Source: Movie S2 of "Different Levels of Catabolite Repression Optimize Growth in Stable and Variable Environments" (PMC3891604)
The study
The authors compare 18 Saccharomyces cerevisiae strains, and mutants evolved from a laboratory strain, as they change carbon source, using population growth curves and time-lapse microscopy of single cells.

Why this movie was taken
It is an example of the single-cell assay in one non-laboratory strain, UWOPS83-787.3. Cells were grown in glucose for 6 h (caption: "as above", referring to Movie S1), moved to maltose medium and held between a coverslip and an agar pad. Brightfield only: grey levels, no fluorescent marker. In this assay the authors score, for each cell, when a new bud first appears or an existing bud starts growing again. Methods give a 60× oil lens and brightfield images every 15 min; the interval for this file is not confirmed. The first frame has no clock or scale bar; the last shows a different field, with a 5 µm bar and a clock at 0.015 hours. The file therefore seems to join more than one clip; whether all show the same strain and conditions is unsure.

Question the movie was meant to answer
What does each cell do over time after the change of sugar, and how much do cells differ from one another?

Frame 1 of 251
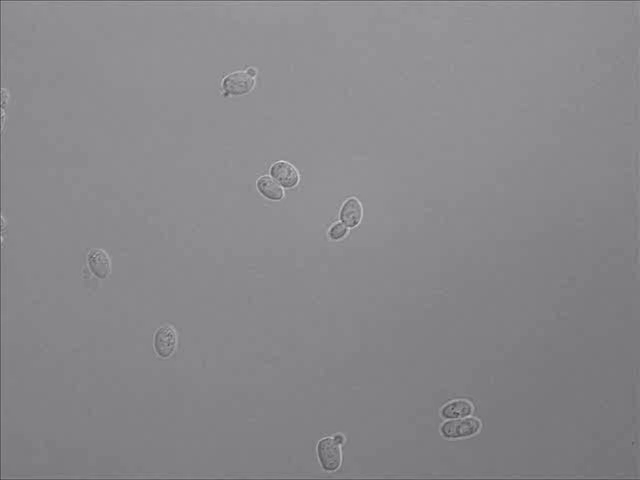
These budding yeast have just lost glucose and must now rebuild their sugar metabolism around maltose. From other work, growth on glucose keeps the MAL genes repressed, largely through Mig1. Using maltose then requires that repression to lift and the MAL activator to switch on the maltose permease and maltase, which brings the sugar in and splits it into two glucoses. A cell short of carbon and ATP cannot easily fund protein synthesis or new wall, so bud growth is a readout of recovery, though it does not show which step was limiting.

The cells entered the switch at different cell-cycle stages, as expected of a population that was dividing asynchronously in glucose. Two oval cells stand alone without a visible bud, probably in G1. Two others carry a small bud, so they had already passed Start. One mother bears a much larger bud, and two pairs of nearly equal cells are either late in division or separated but still attached. Granules and vacuole-like compartments are visible inside several cells.

A single frame cannot tell whether any bud is growing or stalled. The test is when each bud resumes or first appears, and whether cells sharing this medium do so together, far apart, or never.

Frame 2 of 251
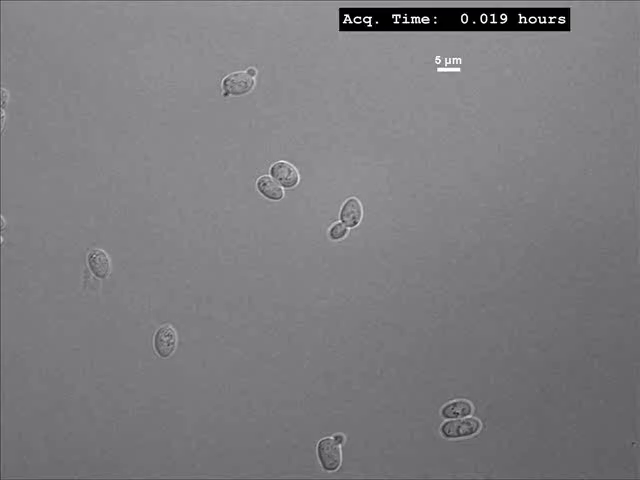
These yeast are shown at the same moment as before, now with a clock, so their unchanged buds say nothing about arrest or growth. Each bud and granule keeps its place, and the only difference is sharper contrast. The clock reads 0.019 hours, about 70 seconds, probably counted from the start of imaging rather than from the sugar change, so the time already spent in maltose is unknown.

The frame gives a baseline for scoring. By the 5 µm bar, the unbudded cells are about 7 µm long, the two small buds about 2 µm across and the large bud about 4 µm. One small-budded cell also has a tiny dark knob at its opposite pole; only later growth would distinguish a bud from attached debris.

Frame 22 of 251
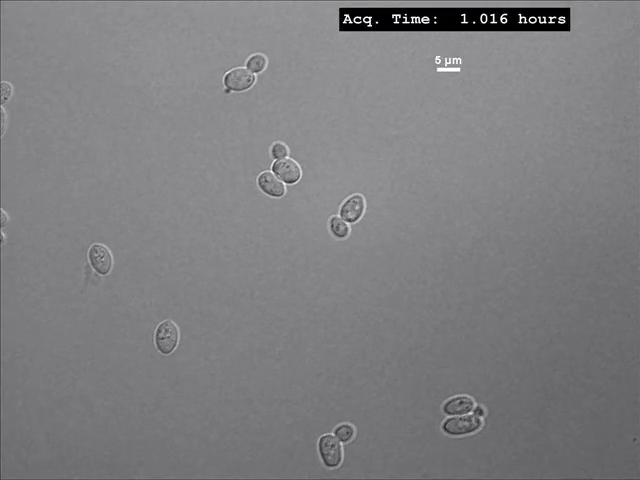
Most of these yeast are building buds within the first hour of imaging, so they have enough carbon and energy for wall and protein synthesis. Both small buds widen steadily from about 2 to 4 µm. One cell of a touching pair starts a new bud by 0.35 hours, now about 3.5 µm, and the other pair bears one by 0.85 hours, though which partner made it is unclear. The two lone cells remain unbudded, so the population is already uneven.

The long arrest implied by my first note is not visible in the budding cells. MAL genes may be weakly repressed in this strain, or induction may have preceded imaging; stored carbohydrate or a different condition in this clip is also possible. Already-budded cells may simply be finishing a committed cycle, but new buds imply recent passage through Start or earlier commitment.

The large-budded pair hinges at its neck late in the interval, perhaps as the septum is cleaved. The dark knob has not grown, so it is probably debris.

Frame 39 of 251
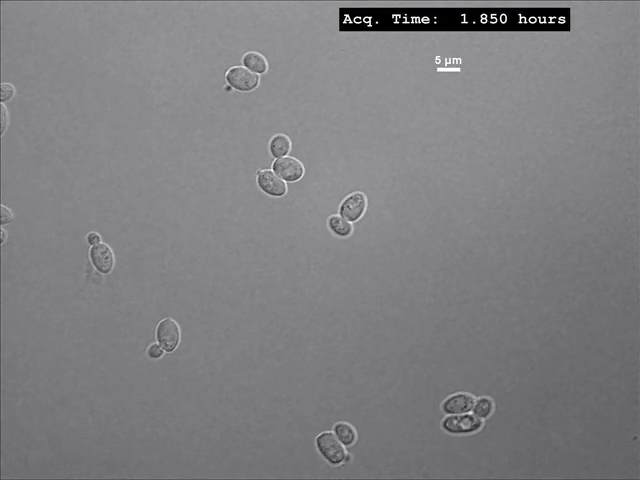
Both lone yeast have now entered a new division cycle, showing that they can fund growth after the switch. One shows a bud by about 1.35 hours, with a hint at 1.18, and the other by 1.52; both buds reach about 3 µm by 1.85 hours. Commitment at Start, followed by Cdc42 focusing secretion and wall synthesis at one site, is known to precede budding. At about 7 µm these cells were not obviously small, so their wait may reflect metabolic recovery, though cell-cycle position could also explain it.

The two buds that began small now exceed 4 µm, and both pivot against their mothers between 1.35 and 1.52 hours. This fits daughter-driven septum digestion after cytokinesis. One of these mothers bears a new knob by 1.85 hours, probably her next bud, while her smaller daughter has none, as expected if daughters need more G1 growth. One cell of the touching trio may also be budding.

The pair that hinged earlier still makes no bud, so it now lags.

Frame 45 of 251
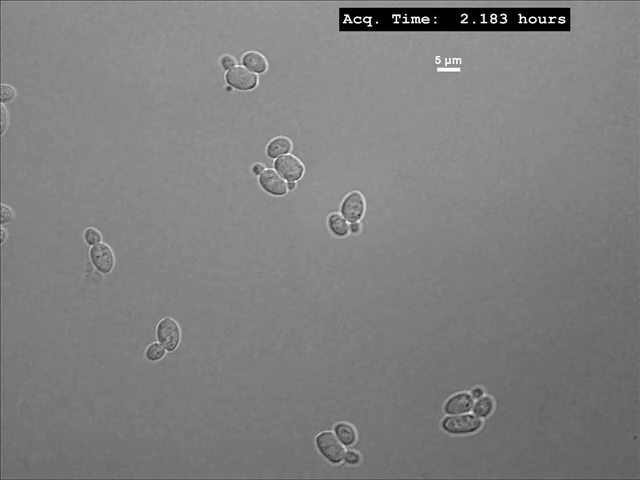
These yeast are starting a second round of budding close together, so recovered cells are sustaining the supply of carbon and ATP that division needs. By 2.02 hours, the second mother that began with a small bud has a new one, which reaches about 3 µm by 2.18 hours. The other such mother's knob also grows, confirming it as a bud, while both daughters remain unbudded.

In the touching trio, the bud begun at 0.35 hours pivots by 2.02 hours, suggesting separation after a budded period of about 1.6 hours. A bud enlarges on the lower cell, and another appears between it and the middle cell; the middle cell, having just divided, is a plausible parent. A bud also emerges in the other cluster, parent unclear.

The lagging pair finally buds beside its junction, probably from the larger cell, so its wait was delay, not permanent arrest. The formerly lone cells keep enlarging first buds, placing them about one cycle behind. Whether slower metabolic adaptation or starting cycle position caused that spread remains unresolved.

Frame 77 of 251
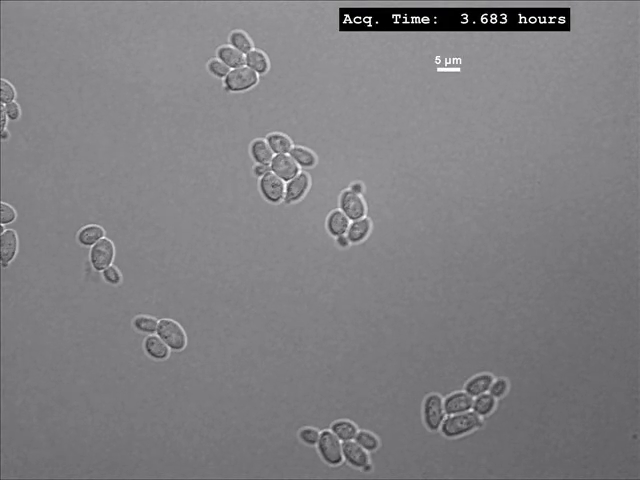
Every lineage in view is now cycling, so these yeast are sustaining growth rather than spending a last reserve. Counting buds, cell bodies rise from about 22 to 35 in 1.5 hours, a doubling time near 2.2 hours; the area they cover rises about 1.8-fold, doubling in about 1.8 hours.

The two mothers that began with small buds bear third buds by 3.35 hours, 1.3 to 1.5 hours after their second. The formerly lone cells rebud by 3.18 and 3.35, each about 2.0 hours after its first hint of a bud. Images every 10 minutes can resolve that gap, so the late starters' first full cycle was longer as well as later, though two cells of each kind are few. Incomplete recovery or ordinary variation between mothers could explain it.

First daughters of the early mothers probably both bud by about 2.68 hours, well after their mothers, fitting the longer daughter G1. In the lagging pair, the larger cell buds at its far end by 3.52 hours, and another bud emerges near its smaller partner. If that partner is the parent, this may be its first, making it the slowest starter.

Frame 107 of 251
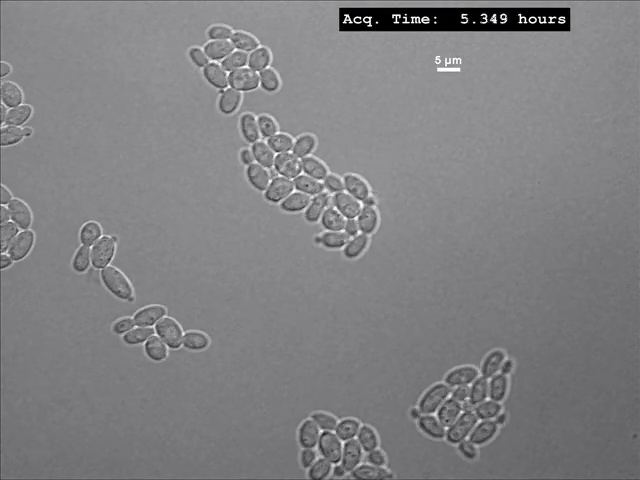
These yeast keep dividing without a visible new stall, so carbon supply continues to meet demand. By the same rough count, bodies rise from about 35 to 70 in 1.67 hours, a doubling time near 1.7 hours. Covered area still doubles in about 1.8 hours, as in the previous interval, so overall growth is probably steady rather than speeding up.

Differences persist within this growth. One formerly lone mother starts her third bud by 4.52 hours, only about 1.3 hours after her second, while the other does so at about 5.35, again after 2.0 hours. The latter's second daughter meanwhile grows longer than the mother and begins a bud at her far tip. Prolonged polarised growth before division could explain that size, but the division itself is not visible. Both mothers' first daughters bud by about 3.85 to 4.0 hours, well after first appearing as buds, again fitting a longer daughter G1.

The lagging pair reaches about nine bodies, so its early delay has not become lasting slow growth. Its descendants meet the neighbouring microcolony near 4.7 hours as expanding cells push outward, making parentage harder to score.

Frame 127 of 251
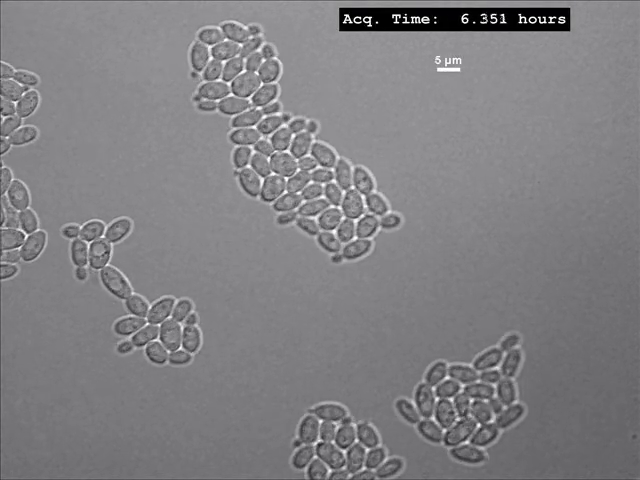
These yeast are still dividing freely: bodies I can follow rise about 1.5-fold in one hour and covered area about 1.45-fold, doubling times near 1.7 and 1.9 hours, so there is no clear sign that sugar is limiting.

In one formerly lone lineage, the mother's new bud and the oversized daughter's tip bud start together near 5.35 hours. By 6.35 they are about 6 and 5 µm long, so size has given the daughter no obvious speed advantage once budded. Two other cells in this lineage bud only by about 5.7–5.85 and 6.0 hours, keeping the cycles staggered. The oversized daughter buds at the end facing away from her mother, which fits the bipolar pattern known for diploid yeast, though one cell is weak evidence.

Expanding microcolonies are now joining. By 5.68 hours a peripheral cell swings sideways as two colonies touch, and buds then pack the junction. The formerly lone lineages also meet, through that tip bud. The cells remain largely in one layer, probably because coverslip and agar confine them.

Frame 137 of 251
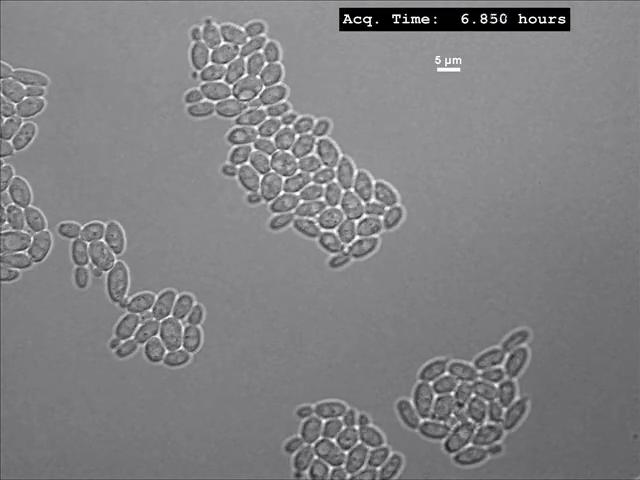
These yeast still complete cycles and start new ones at the colony edges, but their spread has begun to slow. Covered area rises about 15% in half an hour, a doubling time near 2.6 hours against 1.9 in the previous hour. Cells still lie largely in one layer, so growth is not obviously hidden by overlap, though half an hour is too short to exclude a chance lull between rounds of budding.

In the formerly lone lineage, the oversized daughter's tip bud pivots by 6.52 hours and the mother's bud by 6.68, about 1.2 to 1.3 hours after both appeared. Septum cleavage would free the joints this way, although contact with the neighbouring colony could have helped turn the tip bud. By 6.85 hours the mother carries a fresh small bud, and a tiny one probably sits at the oversized daughter's same tip. That gives both a budding interval near 1.5 hours, shorter than the mother's two earlier intervals of about 2.0 hours, so this late starter has now reached the early starters' pace.

In the joined microcolonies, new buds project outward at several edges, while a cell at the far end swings inward after its mother shifts. Small buds also fill gaps inside the densest separate colony.

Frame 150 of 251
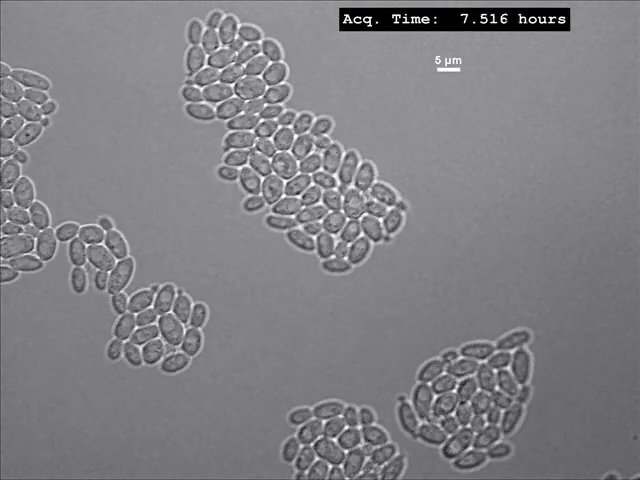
These yeast keep budding and reshaping their colonies, but growth in the layer is clearly slowing. Covered area rises only about 15% in 0.67 hours, a doubling time near 3.3 hours. A small formerly lone colony, the dense separate colony and the much larger fused one all slow together, to about 3–4 hours, before much overlap is visible. Slowing at the same time in colonies of such different size points to something shared, such as falling sugar or oxygen, accumulated light exposure or pressure under the coverslip, more than to packing alone; the movie cannot say which.

In the formerly lone lineage, the probable bud at the oversized daughter's tip is confirmed: it and the mother's bud are each about 4 µm long by 7.52 hours. A third cell there buds by about 7.02 hours, and the lineage reaches the neighbouring colony.

In the joined colonies, a bud swells in a gap between two cells at the lower tip. The cell beyond it keeps its angle until 7.35 hours, then swings across to cap the gap by 7.52. Gradual pushing followed by sudden release of an attached joint, perhaps by septum cleavage, would explain this. In the dense separate colony, projecting cells similarly fold toward the main body between 7.18 and 7.35 hours.

Buds still appear at different times around several edges, so cycles remain staggered with no common arrest.

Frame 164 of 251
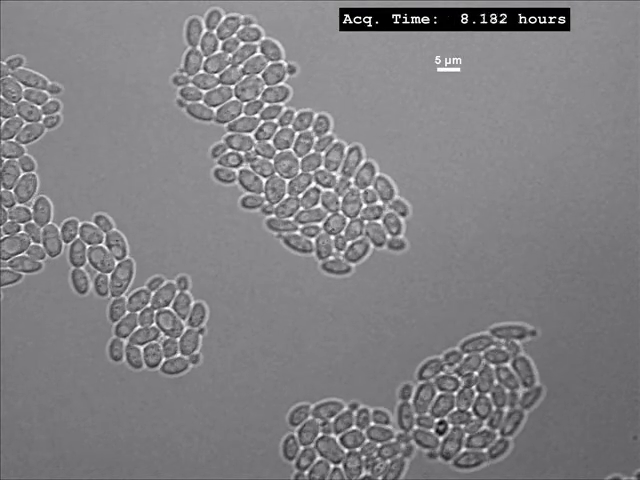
These yeast keep dividing, but the slowdown deepens: covered area gains only about 12% in 0.67 hours, a doubling time near 4 hours. Some growth may now be leaving the single layer. Inside the dense separate colony, a very dark, compact body about 3 µm across appears by 7.68 hours among the small buds and stays. A bud squeezed above or below its neighbours, and so out of focus, would explain the sudden onset; a collapsed dead cell is the main alternative, and brightfield cannot separate them. One such body is too little to account for the lost spread.

Bud growth continues around it. At the far tip of the joined colonies, two buds of about 1.5–2 µm reach roughly 4 µm by 8.18 hours, and fresh buds appear on the opposite end's flanks. An elongated cell projecting from the dense colony starts a bud at its outward tip, hinted by about 8.02 hours and clear by 8.18, again fitting distal budding. That colony meets its neighbour by about 7.85 hours. Near the formerly lone lineages, a cell bridging two colonies also swings nearly upright, probably from neighbours' pressure or a loosened joint.

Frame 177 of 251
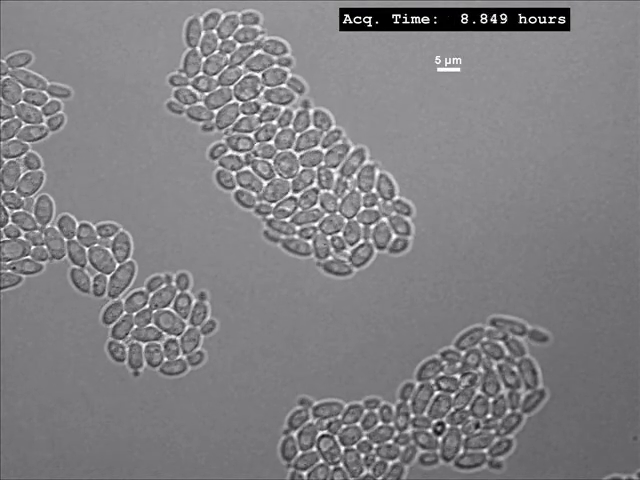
These yeast still extend individual edge buds quickly, yet their colonies spread far more slowly than before. The tip buds on the elongated cell of the dense colony and on a cell of the leftmost colony go from about 1.5–2 to 5 µm long in 0.67 hours. That is only modestly less than the oversized daughter, which earlier lengthened from about 1.7 to 6.4 µm over the same time. Covered area meanwhile rises about 10%, a doubling time near 4.6 hours. Fewer cells growing at once, or longer waits between buds, would reconcile the two.

New cycles keep starting out of step: the formerly lone colonies show a fresh bud by 8.68 hours, and small buds emerge on both flanks of the waist joining the two fused colonies. A growing bud just above it swings along the flank, probably pushed by expanding neighbours.

The dark body in the dense colony has barely widened since 7.68 hours, which favours a dead cell or a bud growing vertically over one spreading sideways. A second, smaller dark spot appears nearby by 8.52 hours, and several interior cells gain heavier outlines, perhaps because crowding tilts them out of focus.

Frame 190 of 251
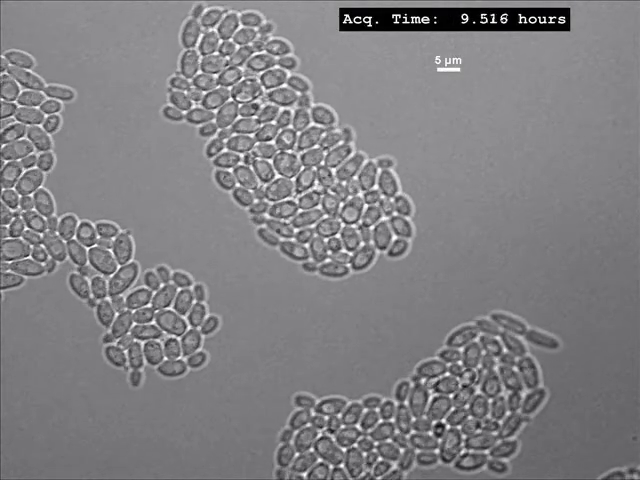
These yeast are still making wall and starting new buds, and some put that growth into length, but the colonies as a whole now gain only about 8% in area in 0.67 hours, a doubling time near 6 hours. The elongated cell of the dense colony extends its tip bud from about 5 to 8 µm while the bud stays under 3 µm wide. The bud is now nearly as long as its mother and in line with her, about 1.3–1.5 hours after it appeared. Prolonged apical growth, as from a delayed switch to all-round expansion, would explain this slender form. The leftmost colony's tip bud grows only to about 6.5 µm, so elongation is not uniform.

In one formerly lone colony, an edge cell swings upright by 9.02 hours and closes the gap to its sister colony; small buds then fill the space behind it. On the fused colonies, a flank bud first visible at 9.02 hours reaches about 3 µm.

Inside the fused colonies, small bodies overlap and round vacuole-like compartments stand out more, perhaps from crowding out of focus. Growth hidden in this way may make the slowing look stronger than it is. The dense colony's dark body still has not enlarged, again favouring a dead cell or vertical bud.

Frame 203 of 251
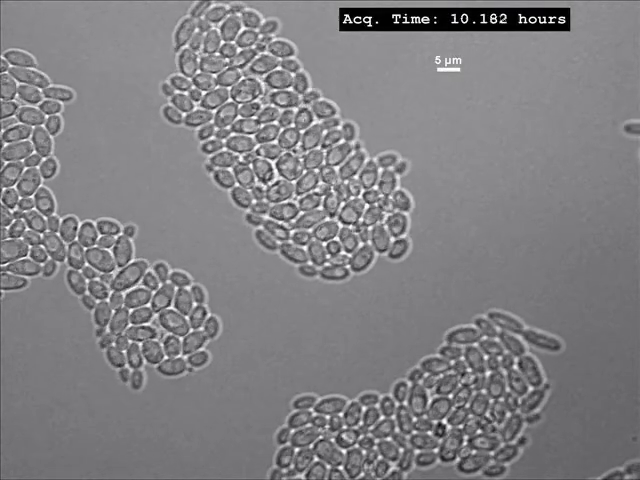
These yeast are still starting buds out of step, but both their colonies and two prominent buds are growing slowly. Covered area gains about 6% in 0.67 hours, a doubling time near 8 hours, so a general slowdown may be contributing. The slender bud of the dense colony gained about 3 µm in the previous interval but now lengthens only from about 8 to 8.5 µm and thickens slightly. The leftmost colony's tip bud stays near 6.5 µm. Bud growth is known to turn from apical to all-round, then slow around mitosis and cytokinesis, so each bud's own cell cycle would also fit, but neither joint visibly hinges.

Meanwhile, a bud at the shoulder of the fused colonies appears by about 9.85 hours and reaches 2–3 µm, parent unclear. Another swells to a similar size on the bridge between the formerly lone colonies, and tiny buds line the dense colony's outer flank by 10.18 hours.

A few interior cells in the fused colonies gain brighter, heavier borders, perhaps from tilting under pressure. The dense colony's dark body remains compact.

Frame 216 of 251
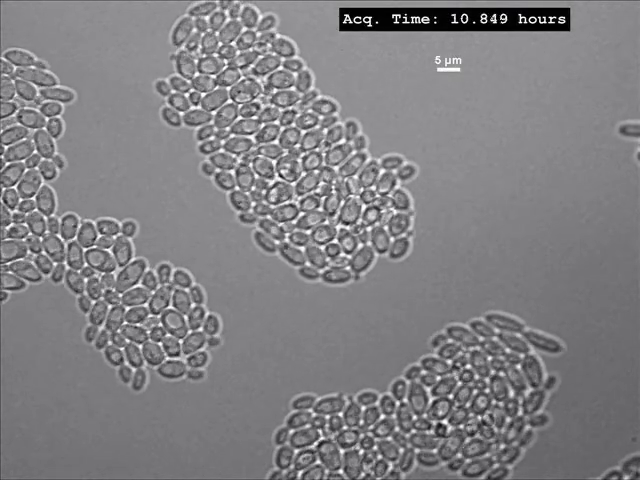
These yeast are still starting buds, but the slowdown that began after about 6.4 hours continues: covered area gains about 5% in 0.67 hours, a doubling time near 9 hours. The buds at the fused colonies' shoulder and on the bridge between the formerly lone colonies each gain only about 1 µm, against 3 µm or more for earlier tip buds. Shared sugar or oxygen depletion and pressure remain possible, as does growth out of the layer, since heavy, rounded outlines multiply inside the dense colony. Hidden growth cannot be the whole cause, because spread was already slowing before overlap was obvious.

New cycles still begin. Two buds on that colony's outer flank reach about 2.5–3.5 µm, and a tiny knob, probably a bud, appears at the fused colonies' lower tip by 10.85 hours.

The slender bud stays near 8.5 µm, unhinged, with no new bud on it or its mother about 2.7 hours after it appeared. Elsewhere, stabilised or excess Swe1 delays mitosis and promotes cell elongation (PMC2714844), so a delayed mitosis is plausible, though unresolved separation would look similar.

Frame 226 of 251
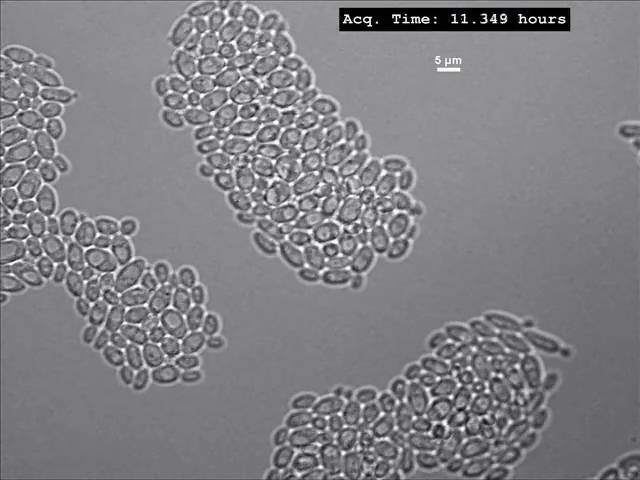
These yeast show that the slender bud had not stalled: both it and its mother have started new buds, so they have very probably completed mitosis even though their joint has not swung open. By about 11.2 hours a knob marks the daughter's far tip, and another sits at her mother's end beside the joint; by 11.35 both are 1–2 µm. The daughter thus buds about 3 hours after she first appeared, nearly together with her mother. In filamentous yeast, prolonged G2 makes daughters large enough to need little extra G1, which would explain this near-synchrony. The leftmost colony's tip bud also gains a tiny distal knob, about 3 hours after it appeared.

These cycles are slow for this population. The slender bud's mother also waited about 3 hours between buds, against 1.2 to 2.0 hours for mothers in the first hours, and earlier daughters budded after 2.0 to 2.7. Longer cycles at the free edge, with covered area now doubling in about 10 hours, suggest a limit reaching beyond crowded interiors. It is uneven, though: the fused colonies' shoulder bud swings against its neighbour by 11.18 hours, only about 1.3 hours after appearing, like budded periods near 6.5 hours. The lower-tip knob reaches 2–2.5 µm, confirming a bud, and another emerges on the flank.

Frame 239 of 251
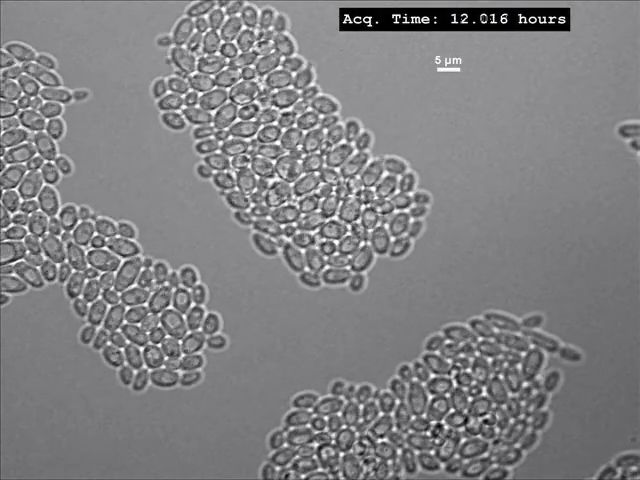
A few edge yeast can still build buds quickly, but the population as a whole gains only about 5% in area in 0.67 hours, a doubling time near 10 hours. The slender daughter and her mother enlarge their new buds almost in step, from 1–2 to about 4.5–5 µm long, a gain close to, if slightly below, that of earlier tip buds. That supports my reading that both had completed a cycle. It also suggests that the slowing lies more in how often cells bud, and how many do, than in how fast a favoured edge bud extends; a shared shortage that mainly lengthens G1 would fit. The daughter's bud again points outward from her distal end, as does the leftmost cell's, now about 3 µm, so growth at the far pole is being repeated across generations.

New cycles still start separately: the fused colonies show a fresh flank bud by 11.68 hours, reaching 2–3 µm by 12.02, and the lower-tip bud grows only to about 3–3.5 µm.

Dark, overlapping bodies become more prominent inside the dense colony and now its neighbour, so some interior growth is probably going vertical; cell death remains possible.

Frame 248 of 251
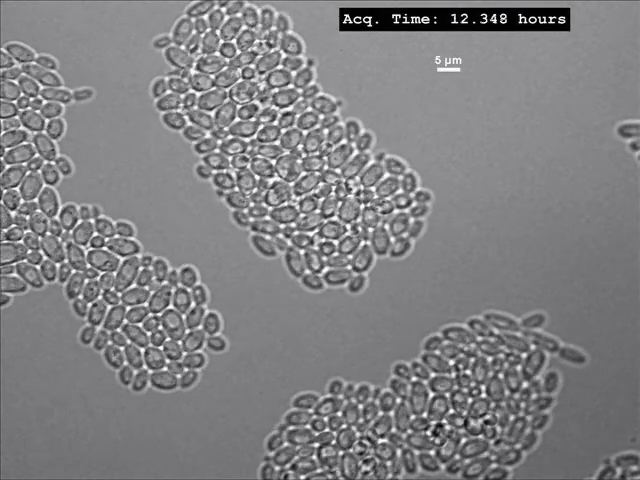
These yeast are still dividing slowly as the movie nears its end, and the slender lineage may be passing its elongated form on to a new generation. In 0.33 hours the slender daughter's distal bud grows from about 4.5–5 to 6 µm while staying narrow, and her mother's bud reaches about 5.5 µm. The leftmost cell's distal bud goes from about 3 to 4 µm. Repeated apical growth at the far pole resembles filamentous growth in other yeast, although most cells here stay oval, so a shared nutrient trigger is not shown.

New cycles still start singly: tiny knobs, probably buds, appear on the fused colonies' outer flank by 12.35 hours, and another small bud lies on the bridge between the formerly lone colonies. A dark, overlapping body now stands out inside the fused colonies too, consistent with vertical crowding or a dying cell. Covered area gains only about 2%.

Every starting cell whose fate could be followed resumed growth. They differed chiefly in timing, with first new buds spread over roughly two hours or more. That is about one budding interval of the early mothers, so starting cycle stage alone could produce much of the spread; the separate role of metabolic adaptation remains unresolved.

